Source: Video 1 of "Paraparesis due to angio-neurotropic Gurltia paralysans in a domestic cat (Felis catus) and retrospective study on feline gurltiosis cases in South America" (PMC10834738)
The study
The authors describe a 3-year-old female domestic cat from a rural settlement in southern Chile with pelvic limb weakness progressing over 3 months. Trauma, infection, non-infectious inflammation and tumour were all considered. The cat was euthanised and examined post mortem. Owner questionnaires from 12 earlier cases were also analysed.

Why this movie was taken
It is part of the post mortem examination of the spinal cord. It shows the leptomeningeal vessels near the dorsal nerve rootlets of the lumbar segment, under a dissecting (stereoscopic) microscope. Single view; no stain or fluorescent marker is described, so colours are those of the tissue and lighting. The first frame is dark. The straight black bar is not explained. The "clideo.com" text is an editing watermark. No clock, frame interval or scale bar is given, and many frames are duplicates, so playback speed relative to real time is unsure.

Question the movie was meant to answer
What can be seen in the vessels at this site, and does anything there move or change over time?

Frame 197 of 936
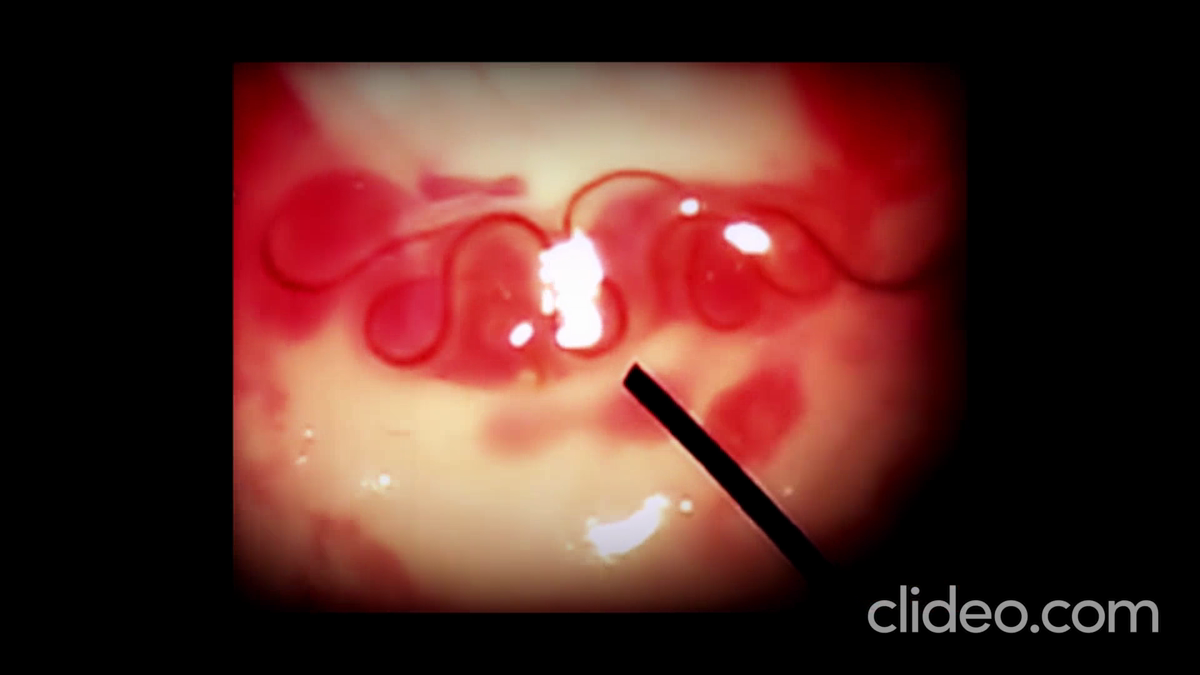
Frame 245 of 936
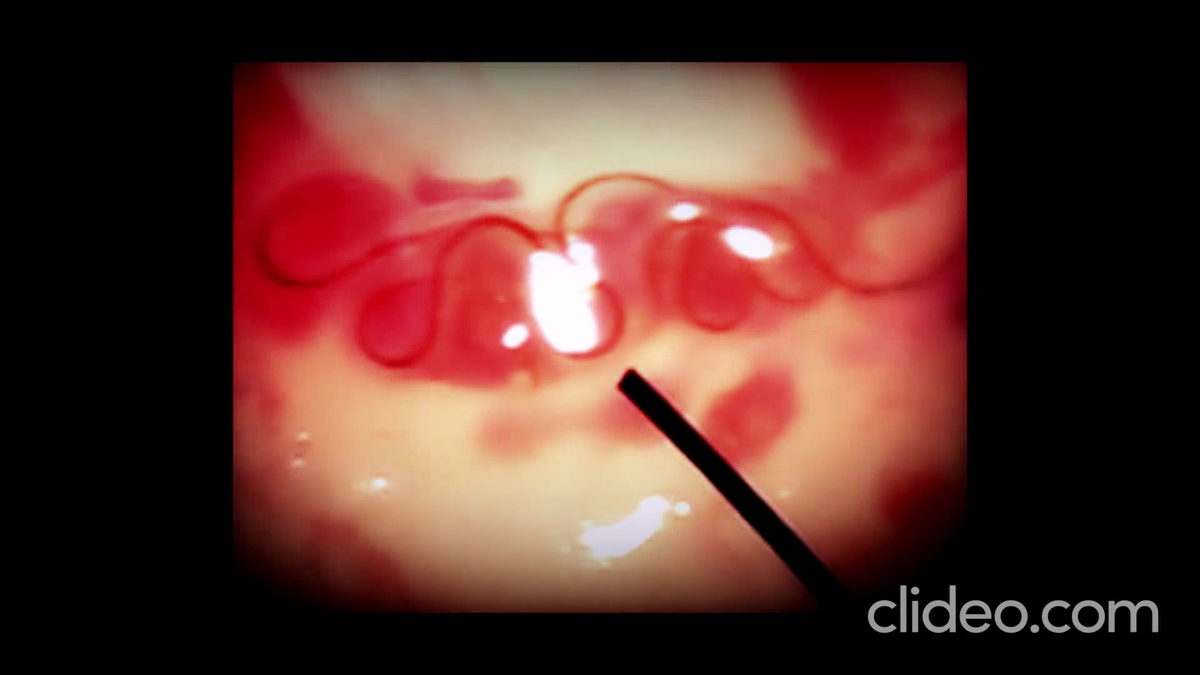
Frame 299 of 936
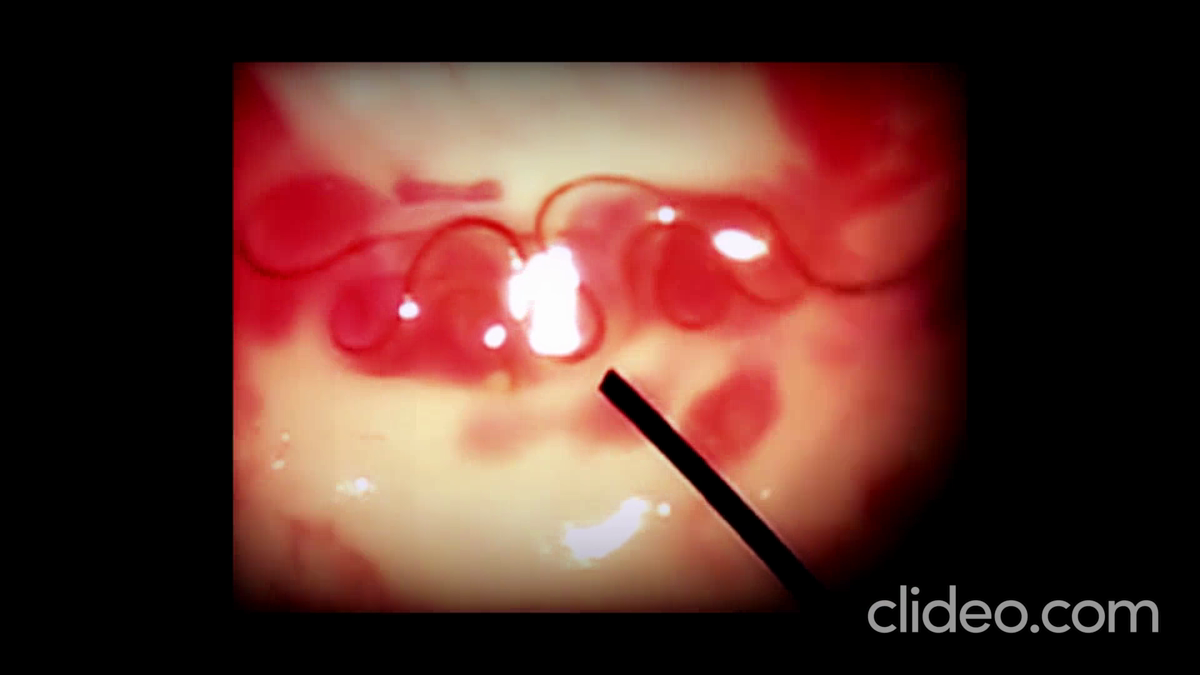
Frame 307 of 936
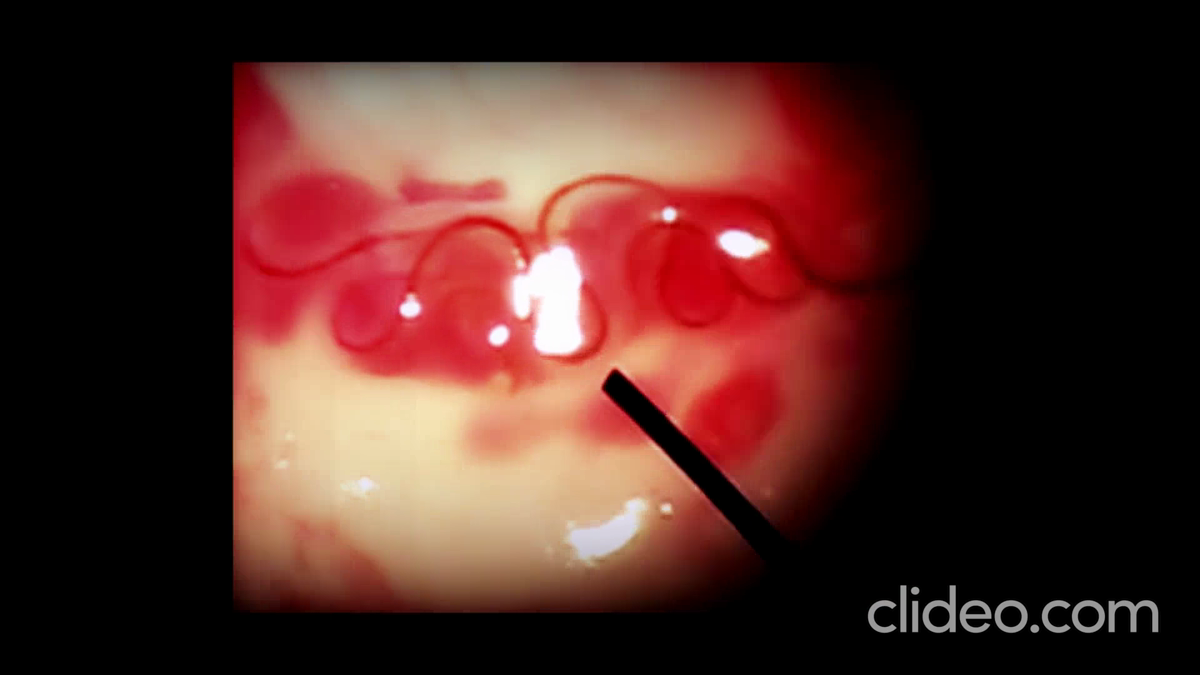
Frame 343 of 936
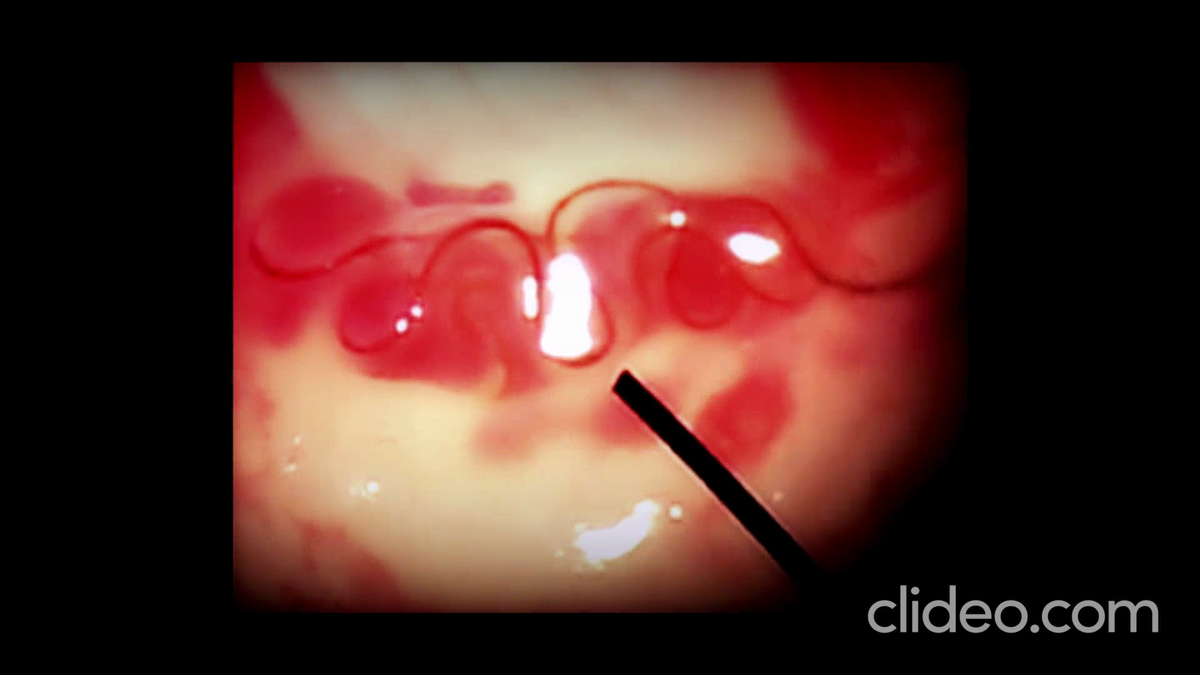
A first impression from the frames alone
A worm-like body flexes locally and reversibly in the vessels of the dead cat. Seen: the low loop rises until about 457, falls by 571, then opens into a near circle by 673. The hairpin neck widens, narrows and reopens, while the blood patch by the pointer stays nearly fixed. Established: host flow has stopped, and nematodes bend by contracting longitudinal muscle against pressurised body fluid. Inference: a live nematode, probably Gurltia paralysans, has outlived its host's circulation. Reversals in different places argue against one-way tissue recoil. Independent movement is the most direct evidence here that the thread is not a vessel or fibre.

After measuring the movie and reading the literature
Living worm writhes in dead cat's spinal veins
In one film, a thread-like parasitic worm in the blood-filled veins over a dead cat's spinal cord bends and unbends while fixed marks nearby stay almost still, as the authors themselves report in one sentence.

The strand changes shape locally and reversibly, but this is one film of one cat, and the cause cannot be tested from it. No touch or warmth response, handling record, clock or time since death is available.

The camera moves, so frames were aligned to the blood patch beside the pointer. From frame 197 the pointer stays within 4 pixels of that patch and a separate purple patch within 6. Of 8 tracked points on the strand, 5 go out and back by 14-23 pixels. One more is borderline (11.9), and two are no larger than control movement (8.7 and 3.4). The bottom of the low loop rises from 373 to 352 by frame 457 and is back at 374 by 571. The loop flattens, then rounds out: axis ratio 0.74, 0.55, then 0.80 at 673. The hairpin narrows and reopens after 571, but its earlier widening is hidden by glare.

Some measurements count against a simple reading. The tissue beside the worm is not still: left blood-space edges shift by up to 8-12 pixels, and the edge of the loop's own space reaches the 14-pixel limit of the search. At frame 571 that edge moves in step with the loop. Yet it hardly moves while the loop rises, and it returns by 673 while the loop stays down. A worm pushing soft tissue fits better than tissue carrying a passive thread, but that direction is inferred.

The points also turn at different times: loop about 455, arch 589, right hairpin limb 751, far-left strand 839. Drift would move them together, and settling would not return them. Active bending by a live worm is the best explanation, at about 95%.

The source paper says so already. Its Results report 'moving adult nematodes' in these vessels, later extracted. Figure 3A arrows the worms at this site and 3B shows the spicules of a male; PCR matched Gurltia paralysans. Figures 2 and 4 show congestion and worm sections, not movement.

Surviving the host's death is not surprising: related Angiostrongylus vasorum adults were recovered alive from clotted blood one hour after a dog died. What is left is a rough measurement of the bending. A wave travelling along the body is possible, but one pass, an unmoved right arch and an untraced body order leave it weak. The observation is real, the reading sound, and both are already in print.

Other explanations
1. Camera motion or drift: raw frames shift by tens of px, but pointer and patch stay within 4 px after registration while the strand moves up to about 52-54 px. About 1%.
2. Tissue settling, drying, pressure or off-screen handling: for it, soft edges beside the worm move by up to 8-12 px and one reaches the 14 px limit; no handling record. Against it, no tool but the static pointer is seen, the far landmarks stay put, the loop returns fully, and the strand's turning points differ. About 3%.
3. Vessel, fibre or moving blood: against it, a body is seen changing path inside blood-filled spaces, and worms were extracted. Below 1%.
4. Glare, exposure or focus: highlights wander and hide the hairpin early; the loop, arch and far-left tracks are dark lines mostly outside them. Below 1% as the cause.

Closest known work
Nearest: PMC10834738 (opened), same movie and worm; already says the adults were moving. Left as new: only a rough measurement of the bending in this one film.
PMC3671434 (passages opened): Angiostrongylus vasorum, same family; adults recovered alive from clotted blood at necropsy one hour after the dog's death. Same: adult metastrongyloids outliving the host. Differs: species, host, vessel; no filmed bending in the passages read.
PMC9324590 (passages opened): Gurltia review; cites a motile adult in a cat's eye; its QR video shows a paretic cat.
PMC7694988 (passages opened): its videos show the cats.
PMC8707030 (searched inside): no match for alive, motile or moving.
PMC6603047 (abstract opening only, not opened): filarial larvae moving in lymphatics of a living host.

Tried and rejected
Bottom-left stain and upper-right vessel as landmarks: unstable. Loop-space edge as a control: unreadable as a line and at the search limit as a template late in the film. Left blob edges: usable only as a worst-case bound. Loop-top tracker near 300-450 jumps, so its 'height' values were dropped. Loop segmentation failed at 7 of 28 sampled frames. Neck before about 470: glare. Whole-midline curvature: not attempted, since crossings and glare break the outline. No other film of moving Gurltia in spinal veins turned up, in a limited open-access search.

